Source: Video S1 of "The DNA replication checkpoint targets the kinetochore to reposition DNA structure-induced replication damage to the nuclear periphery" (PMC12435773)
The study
The authors work in budding yeast (S. cerevisiae) carrying an expanded tract of 130 CAG/CTG repeats on chromosome 6. Such tracts form hairpins that disturb DNA replication. They ask how the position of the tract in the nucleus is controlled, and test checkpoint, kinetochore and microtubule factors.

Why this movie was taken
It belongs to the imaging of the repeat locus together with microtubules and the nuclear periphery. In this strain set, CFP-LacI bound to a lacO array near the repeat marks the locus (a spot, apparently shown cyan), mVenus-Tub1 marks microtubules (apparently yellow to orange), and Nup49-mCherry marks nuclear pores, outlining the nuclear edge (apparently magenta). The colour assignment is inferred from the tags. One small field, a single panel of 7 frames. Scale bar 1 µm. The frame interval, exact genotype and any treatment are not stated here; probably an otherwise wild-type repeat strain.

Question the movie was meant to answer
Where is the tagged locus relative to the microtubule signal and the nuclear edge, and does this change over time?

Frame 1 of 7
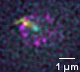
The budding yeast nucleus stays enclosed throughout the cell cycle, and its microtubules grow from spindle pole bodies embedded in the nuclear envelope. Nuclear microtubules hold centromeres through kinetochores, while cytoplasmic ones position the nucleus. Here mVenus-Tub1 reports microtubules, Nup49-mCherry the pores, and CFP-LacI a site beside the 130 CAG/CTG repeats on chromosome 6. In other work, expanded CAG tracts stall replication forks and shift briefly to nuclear pores in late S phase (PMC5113167). Damage-induced nuclear microtubules have also been reported to capture and move broken DNA (PMC6028458). The movie asks whether the repeat locus keeps company with microtubules or with the envelope.

At the start, the locus lies inside the nucleus, not at the pores: its CFP focus sits well inward of the broken ring of Nup49 clusters, which spans about 2 µm. The brightest tubulin lies on that ring and is probably a spindle pole body. From it, one arm runs outward for about half a micrometre, probably a cytoplasmic microtubule. Another extends inward, bright for about half a micrometre and then fading through the locus, which sits on its line about 0.7 µm from the pole. This is proximity, not proof of attachment, because the separation is below the resolution limit and depth is unknown. The inner arm could be a damage-induced microtubule, ordinary kinetochore microtubules or a short spindle. One frame cannot place the cell cycle stage.

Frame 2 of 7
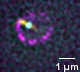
The repeat locus has come closer to the spindle pole while staying on the line of the nuclear microtubule. Its distance from the bright Tub1 base fell from about 0.7 to 0.4 µm. The nucleus shifted about 0.25 µm, which accounts for only about half of the locus's displacement. Poleward movement along the filament could do this; in other work, damaged DNA captured by damage-induced microtubules travels along them toward the nuclear edge (PMC6028458). Free chromatin movement on a centromere tether, or a change in tilt, would look similar, and the brighter Nup49 and CFP foci suggest that the focal plane has changed.

The Tub1 filament now runs brightly for about 1.1 µm from the envelope through the locus and continues as a faint tail. Its inner part was already faintly present, so it has become clearer, but growth is not established. The signal tapers inward without a second bright pole, which makes a short bipolar spindle less likely. A long nuclear microtubule fits better, with shorter kinetochore microtubules probably adding to the bright base.

The locus remains half a micrometre or more from the nearest visible pores. Only a faint stub of the outer arm is left, so the cytoplasmic microtubule may have shortened or tilted out of focus.

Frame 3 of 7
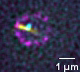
The repeat locus keeps its place in the nucleus while the spindle pole slides, so it now sits on the microtubule's flank. The Tub1 base moved about 0.3 µm along the nuclear edge although the pores as a whole shifted only about 0.1 µm, so the spindle pole body probably moved within or with a patch of envelope rather than with the whole nucleus. The filament turned by only 5–10°. The CFP focus moved less than 0.1 µm and stays about 0.4 µm from the base, yet its centre lies nearly 0.2 µm off the filament axis, with only one side overlapping tubulin.

A locus fixed on the filament should have been carried along, so this fits a loose or lateral contact better, although movement between channel exposures could create such an offset. Yeast centromeres are tethered to the pole by microtubules (PMC4096926), and chromosome 6 is short, so that tether could hold the locus at this range without direct microtubule binding.

The filament's inner part is more distinct but little longer, about 1.2 µm, so growth is not established. It still shows no second pole, and the locus remains about half a micrometre from visible pores.

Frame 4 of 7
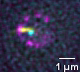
The repeat locus has changed sides of the microtubule yet kept its distance from the spindle pole. The Tub1 filament has swung by nearly 20°, further in the direction of its last, smaller turn, while the CFP focus moved the opposite way around the pole and again lies about 0.2 µm off the axis, on the other flank. Relative to the pores, the locus travelled about 0.4 µm. A site fixed to a rigid filament should have followed the swing. This favours loose contact or none, with the near-constant radius of about 0.4 µm from the bright base fitting a centromere-to-pole tether, although a rolling filament or movement between channel exposures could contribute.

The bright filament is now about 0.9 µm and ends close to the locus, with little signal beyond. Its inner tail may have depolymerised, as dynamic microtubules do, or tilted out of focus; several Nup49 clusters have also changed.

The tubulin base shifted more than most of the pores, so the pole probably moved along the envelope. A faint outer arm, about half a micrometre long, leaves it beyond the pores and is probably a cytoplasmic microtubule. The locus remains inside, roughly half a micrometre from visible pores.

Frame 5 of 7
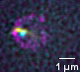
The repeat locus has moved toward the spindle pole, and so toward the nuclear edge, staying on the same flank of the microtubule. The nucleus shifted about 0.3 µm and carried the pole with it, but the locus travelled about 0.5 µm, so its separation from the bright Tub1 base fell from about 0.45 to 0.35 µm. The radius is therefore not strictly constant: a centromere-to-pole tether probably sets an upper limit, within which the chromatin can move. Sliding along the filament or a change in depth would look similar.

The filament turned back by roughly 10°, and this time the locus moved the same way, still about 0.2 µm off the axis. Loose lateral contact remains possible, but one shared turn does not show attachment.

A faint, slightly bent tail again extends beyond the locus, so the microtubule may have regrown or tilted back into focus. Outside the nucleus, the faint arm still points the way the nucleus has just moved, so a cytoplasmic microtubule may have pulled on the pole, though this is a guess. The locus now lies about 0.4 µm from the centres of the nearest visible Nup49 clusters, closer than before but not docked at pores.

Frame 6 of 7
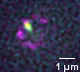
The repeat locus now coincides with the microtubule, in the largest rearrangement so far. The spindle pole has moved about 0.6 µm, and the Tub1 filament has turned by roughly 45°, toward the side where the locus lay. No separate CFP focus remains; a pale blend of CFP and Tub1 along the inner half of the rod probably marks it, about 0.2 µm from the tubulin peak. Relative to the pores, pole and locus have each travelled about 0.4 µm together, as lateral binding or a centromere tether could explain. The filament apparently swung onto the locus, since the locus's bearing from the pole changed less, but overlap in depth would look the same.

Visible Nup49 clusters moved only about 0.3 µm, so the pole probably slid along the envelope as well as being carried by the nucleus.

The bright rod has shortened to about 0.7 µm, but a weak Tub1 tail still follows its line inward to about 1 µm from the pole. Tilting out of focus therefore explains the change at least as well as depolymerisation. The locus remains inside, probably 0.4–0.5 µm from the centres of the nearest visible Nup49 clusters.

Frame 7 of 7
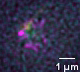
The spindle pole and the repeat locus have probably both moved out of the focal plane, so the locus can no longer be placed. The Tub1 rod has faded to a weak patch near the nuclear edge, within about 0.1 µm of its last peak, with a faint Tub1 and CFP haze reaching inward. Nup49 clusters still outline the nucleus, and one remains bright, so the section still passes through it.

A new, faint Tub1 arm runs outward from the patch, well beyond the pores, reaching about 1.5 µm from the pole with a gap. It is probably a cytoplasmic microtubule. It points the way the pole had just slid, so it may have pulled the pole along the envelope, though this is a guess.

Microtubule depolymerisation alone would not explain the fading, because the stable pole base dimmed and the CFP signal went with it. Nuclear rolling or pole movement in depth fits better; neither signal had declined steadily in the first five frames, so bleaching is probably minor. Their joint loss fits neighbours at similar depth, but does not show attachment.

Across the movie, whenever it could be located, the locus stayed inside the nucleus and beside or over the microtubule. Its distance from the pole fell overall from about 0.7 to 0.2 µm, and it was never docked at visible pores.

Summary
The yeast nucleus anchors its microtubules at spindle pole bodies in the envelope, and chromosomes move within limits set partly by centromere attachment to these poles. No frame interval is given, so times are frame numbers. In frame 1, the CFP-marked repeat locus lay inside the nucleus, about 0.7 µm from the bright Tub1 focus that is probably the pole, where an inner microtubule faded out. In frame 2 it lay on a clearer filament, about 0.4 µm from the pole. In frame 3 the pole slid along the envelope while the locus stayed put, leaving it on the filament's flank. In frame 4 it was on the other flank at a similar distance from the pole. In frame 5 it moved toward the pole, to about 0.35 µm. In frame 6, pole and filament shifted sharply, and CFP blended with a shortened Tub1 rod about 0.2 µm from the pole. In frame 7, both signals faded, probably through loss of focus, while a faint, probably cytoplasmic microtubule reached outward from the pole. Apparent growth and shortening could largely be tilt.

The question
The movie answers this partly. The repeat locus stayed near or against the microtubule and inside the nuclear edge in frames 1–6. It was on the filament's line in frames 1 and 2, on opposite flanks in frames 3 and 4, still lateral in frame 5 and probably overlapping in frame 6. Its position therefore changed relative to the filament, and its distance from the pole fell overall from about 0.7 to 0.2 µm, though not steadily. It was never seen docked at pores, remaining roughly 0.4 µm or more from the centres of visible Nup49 clusters. Frame 7 cannot place it. One nucleus, uncertain depth and no control locus leave attachment, microtubule-driven movement and repeat dependence unresolved.

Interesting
1. The locus neared the pole overall, yet changed flank between frames 3 and 4 at about 0.4 µm. In other work, damaged DNA moves along nuclear microtubules toward the nuclear edge (PMC6028458); a centromere tether with free chromatin movement would also fit. I am moderately confident in the movements, less in their cause. Fast 3D tracking with simultaneous channels, comparing a repeat-free chromosome 6 and a site far from any centromere, would test it.

2. A nuclear Tub1 filament about 1 µm long or more appeared without a visible second pole, most clearly in frames 2–3. It could be a damage-induced microtubule, but a tilted short spindle or kinetochore bundle remains possible; my confidence is low to moderate. Labelling the poles and a kinetochore protein, with and without the repeats, would distinguish these.

3. The pole moved more than the pores in frames 3 and 6, and faint outer microtubules pointed along the nuclear shift in frames 4–5 and along the pole's slide in frame 7. Cytoplasmic microtubules may pull on the pole; this is a guess from faint signals. Nup49 clusters adjoined the Tub1 base throughout frames 1–6, consistent with higher pore density near the pole in other work (PMC5201014). Tracking a pole marker and pores in 3D, with and without nocodazole, would test it.

